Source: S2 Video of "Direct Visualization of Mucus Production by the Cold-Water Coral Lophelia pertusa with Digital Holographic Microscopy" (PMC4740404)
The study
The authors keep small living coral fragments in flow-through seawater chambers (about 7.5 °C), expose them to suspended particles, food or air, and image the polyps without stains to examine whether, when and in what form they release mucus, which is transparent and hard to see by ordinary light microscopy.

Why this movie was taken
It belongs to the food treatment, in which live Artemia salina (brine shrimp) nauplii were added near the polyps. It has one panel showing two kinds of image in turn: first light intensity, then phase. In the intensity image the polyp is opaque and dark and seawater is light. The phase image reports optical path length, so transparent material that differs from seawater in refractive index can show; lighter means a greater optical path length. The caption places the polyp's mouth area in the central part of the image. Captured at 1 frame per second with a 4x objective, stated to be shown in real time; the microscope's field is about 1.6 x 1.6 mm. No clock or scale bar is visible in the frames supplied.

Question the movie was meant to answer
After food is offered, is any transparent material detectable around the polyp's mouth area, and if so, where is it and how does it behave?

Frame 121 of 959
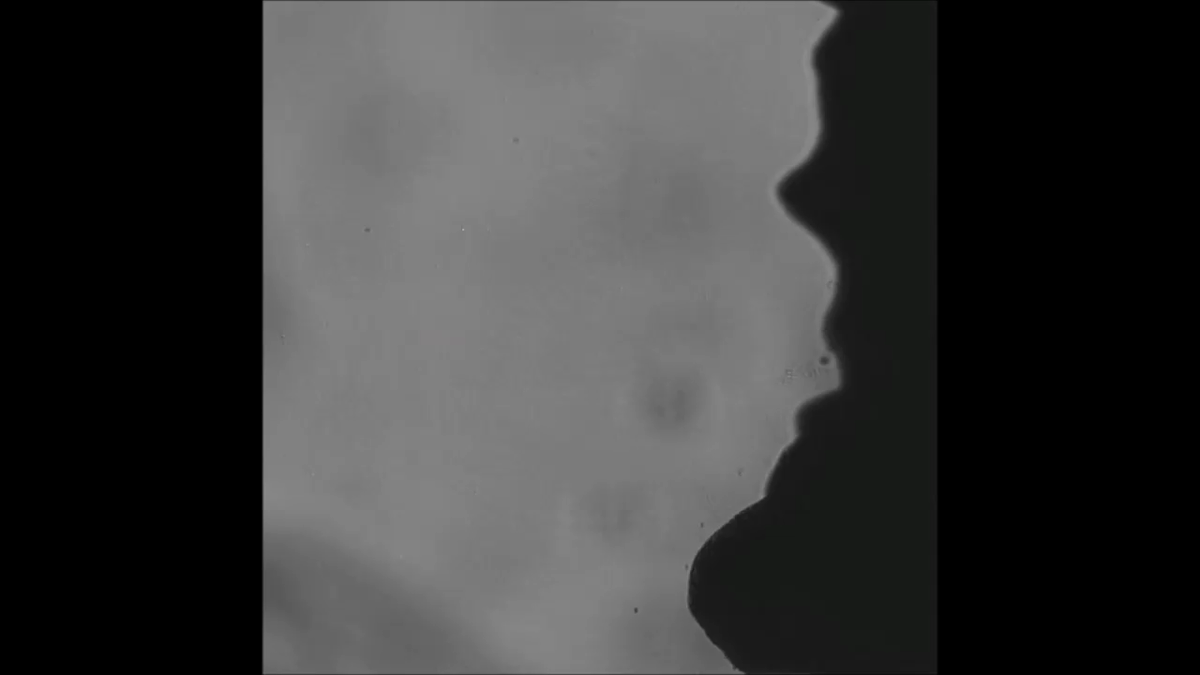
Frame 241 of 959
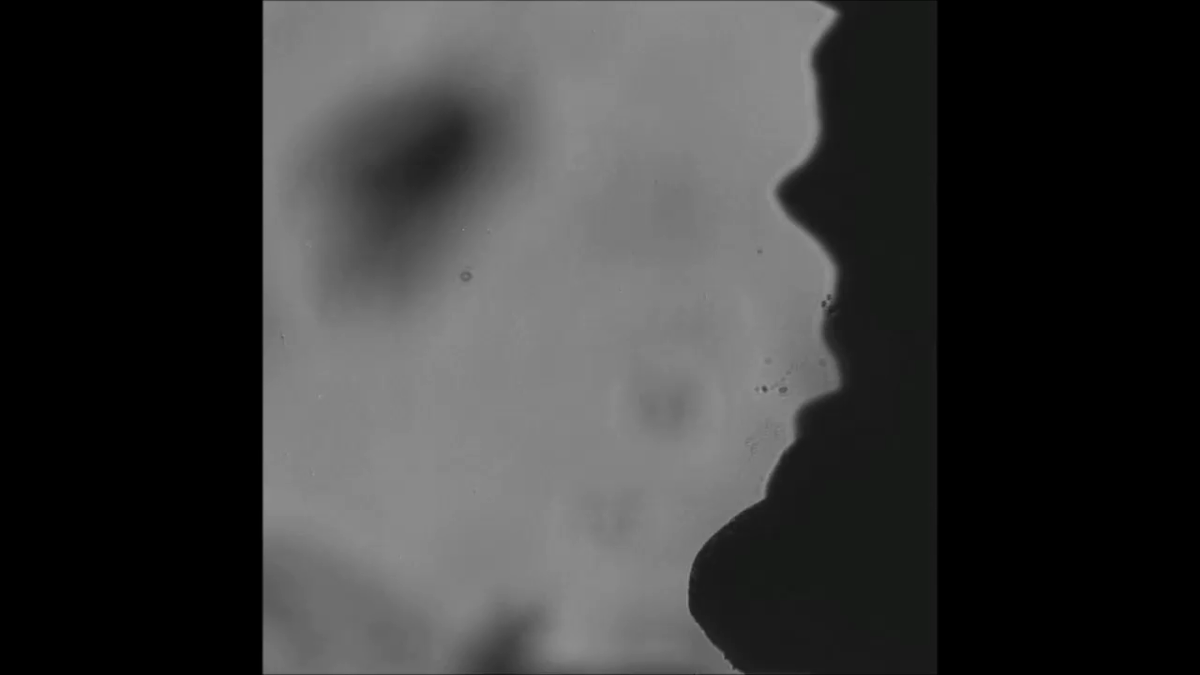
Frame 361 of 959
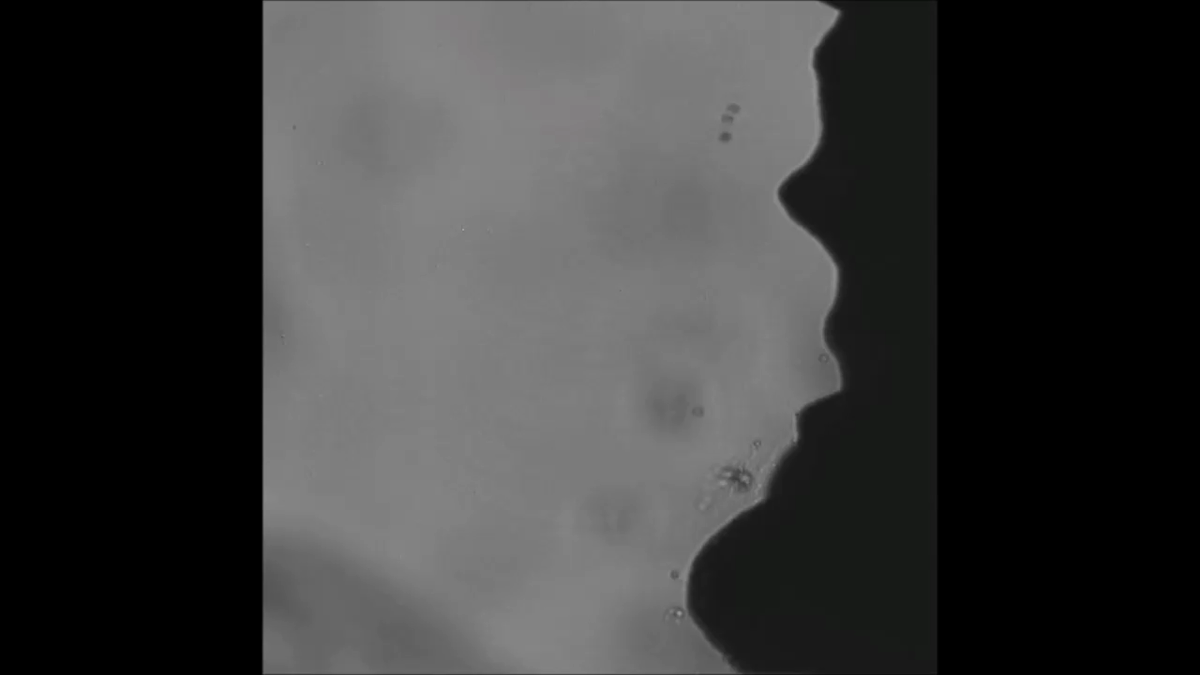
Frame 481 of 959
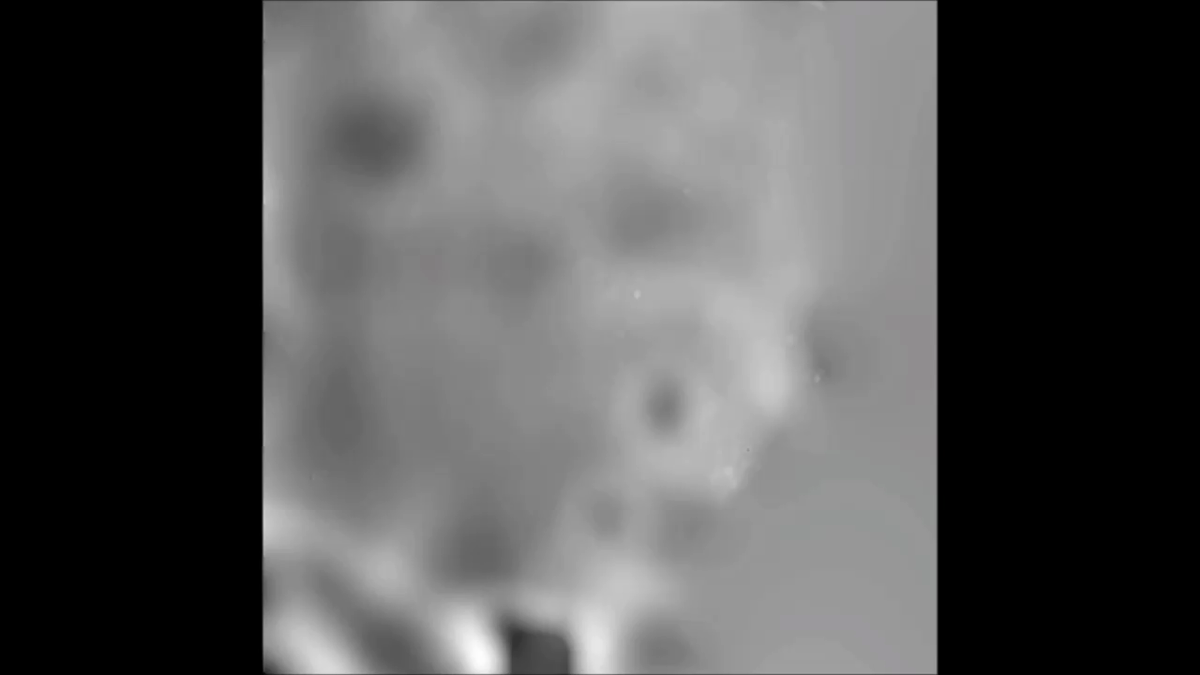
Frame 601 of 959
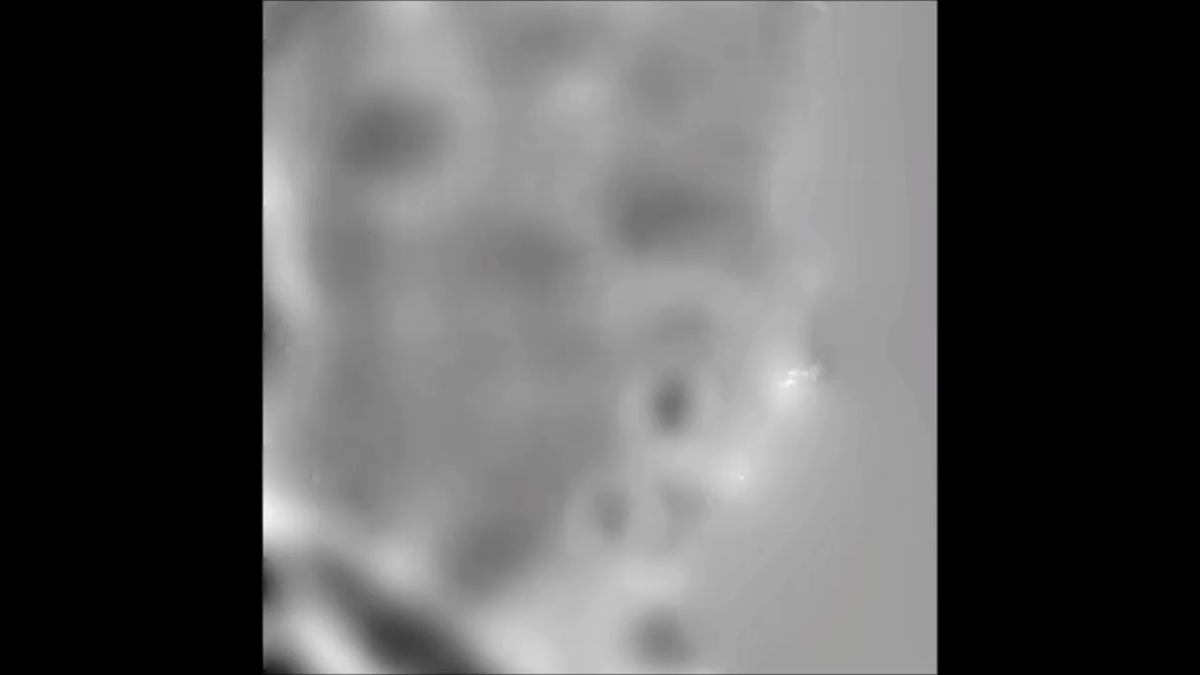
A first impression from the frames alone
Travelling aggregates turn as if sheared by water that is slowest at the tissue. Seen: the clump's loose tail points up and away from the tissue at 319, sideways into open water at 346, and down-left, ahead of the clump, at 361. The bead string tilts in the same sense, from oblique at 240-293 to nearly upright at 319. The granule row steepens the same way from 601 to 691. Established: objects in a shear turn in the sense set by the velocity gradient. Flow past a passive wall is slowest at the wall, whereas a ciliary current in still water is fastest just above the cilia and would turn them the opposite way. Inference: the common sense of turning favours ambient or chamber flow over a ciliary conveyor at this distance. The notes left that choice open on speed alone.

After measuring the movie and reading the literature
Two mucus clumps turn as they pass coral
Two of three mucus-bound objects drifting past one feeding cold-water coral polyp turn in the direction expected if water is slowest beside the tissue, but independent particle speeds support that only weakly and nothing in the movie shows whether the chamber current or the coral's cilia drive the water.

When a coral polyp digests prey, the route its mucus takes depends on what moves the water. The first reader saw three objects turning in a common sense and inferred slow water at the tissue, hence ambient flow rather than cilia.

The tests that would settle this are missing: faster imaging, stopped or reversed flow, arrested cilia. The one that could be tried here, independent particle speeds, came out weak.

The movie holds 16 one-second captures shown twice, in intensity and then phase. Two of three objects turn as described. The clump's tail swings counter-clockwise from about 85 to about 215 degrees in three seconds, in both image types. The string steepens from 49 to 75 degrees on its two clean captures. The granule row does not follow: it reaches about 45 degrees at capture 6 and is back to about 18 by frame 691, while in phase it hardly changes.

Speeds over all features rise with distance from the tissue, and nine linked tracks agree. But much of that comes from slow beads in the recess and from the turning objects themselves. Without them, features 45-70 px out are no faster than those 25-45 px out, only 15 features at 70-110 px remain fast, and four remaining tracks show no trend. Some beads near the lobe are fast at 15-26 px. A synthetic wall-fast flow does give the reverse pattern, so a strong conveyor beside this tissue is unlikely, though the first 20 um are masked.

About half of the clump's turn may be the bend of its path. I put turning by a wall-slow gradient, with that bend, at about 65%, for two objects at one polyp.

The driver is untested. Mean pump flow would be about 20 um/s, several times slower than the objects at nominal scale, so jets, convection, nauplii or a ciliary vortex are needed. In S4 one string follows a closed loop of the equivalent sense. The authors already cite S2 and S4 for circular motions and suggest vortices; the food-treatment figures 4-7 add no motion data. In Porites, active cilia add vortices 200-500 um wide under ambient flow, so the two drivers are not exclusive.

The result is mostly a measurement of a motion the paper mentions, with one of its three examples rejected and its proposed cause left open.

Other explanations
1. Limb of a vortex driven by cilia elsewhere (about 35%). For: the authors read S2 and S4 as vortices; S4 shows a loop; black-coral cilia give average near-surface speeds of 271-341 um/s, and vortices. Against: no closed loop visible in S2.
2. Bend or eddy in ambient flow round recess and lobe (within the 50% for ambient). For: headings bend along the margin. Against: mean pump flow is too slow.
3. Local conveyor fastest at this tissue (about 10%). For: bead A 45-46 px/s at 15-20 px and string 81 px/s at 26 px by the lobe. Against: slow features at 9-45 px; a synthetic wall-fast flow gives the reverse pattern. The 9 px (about 21 um) next to tissue were masked and are untested.
4. Path curvature alone. Explains up to about half of the clump's turn.
5. Mucus tethers slowing some objects. For: the row slows from 32 to 16 px/s and its tilt reverses. Could produce part of the speed trend.
6. Difference of place and time: most slow tracks are recess beads, or come from other seconds than the clump and string. Not excluded; removing them weakens the trend.
7. Shape change or a different part taken for the tail. Possible at 1 capture/s.
8. Objects at different depths overlapping in projection; defocus rings at captures 11-14.
9. Repeated frames or display scaling: unlikely, since distinct captures in intensity and phase agree for the clump.

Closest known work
Nearest: PMC4740404 (opened), same movie, circular motions already attributed to vortices. Left as new: the sense and rate of turning of two objects and a weak speed trend.
PMC7200650, Porites (passages read): boundary-layer flow is parallel to tissue when cilia are arrested; active cilia add vortices 200-500 um wide. Same: ambient and ciliary flow at this scale. Differs: species, PIV, arrested-cilia control.
PMC13319206, black corals (passages read): highest speeds near the ciliated boundary, and vortices. Differs: no wall-fast layer was resolved in S2.
PMC13111671, cnidarian surface currents (passages read): background.
PMC4169935, Shapiro 2014, cited by the source: not in the open collection, not checked.

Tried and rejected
Row steepening through 691: rejected. Independent speed gradient inside 70 px: not supported once clump, string and recess beads are removed; an earlier removal of clump and string only already showed the 45-70 px band peaking at 0-20 px/s. Captures 8-15 alone: too few features. Synthetic controls: the displacement statistic separates wall-slow from wall-fast flow nearest the wall and at 45-110 px, but did not recover fast wall-slow speeds at 70-110 px well, so it is a coarse tool. S1 and S3: peaks near 0-20 px per capture or broad, so no real-movie positive control; S2 beyond 110 px not used, apparently dominated by large moving objects. S4 flow map: mostly empty windows, so S4 judged by eye. Clump principal axis at capture 12: nearly round. A check returned nothing and was rerun as a check.

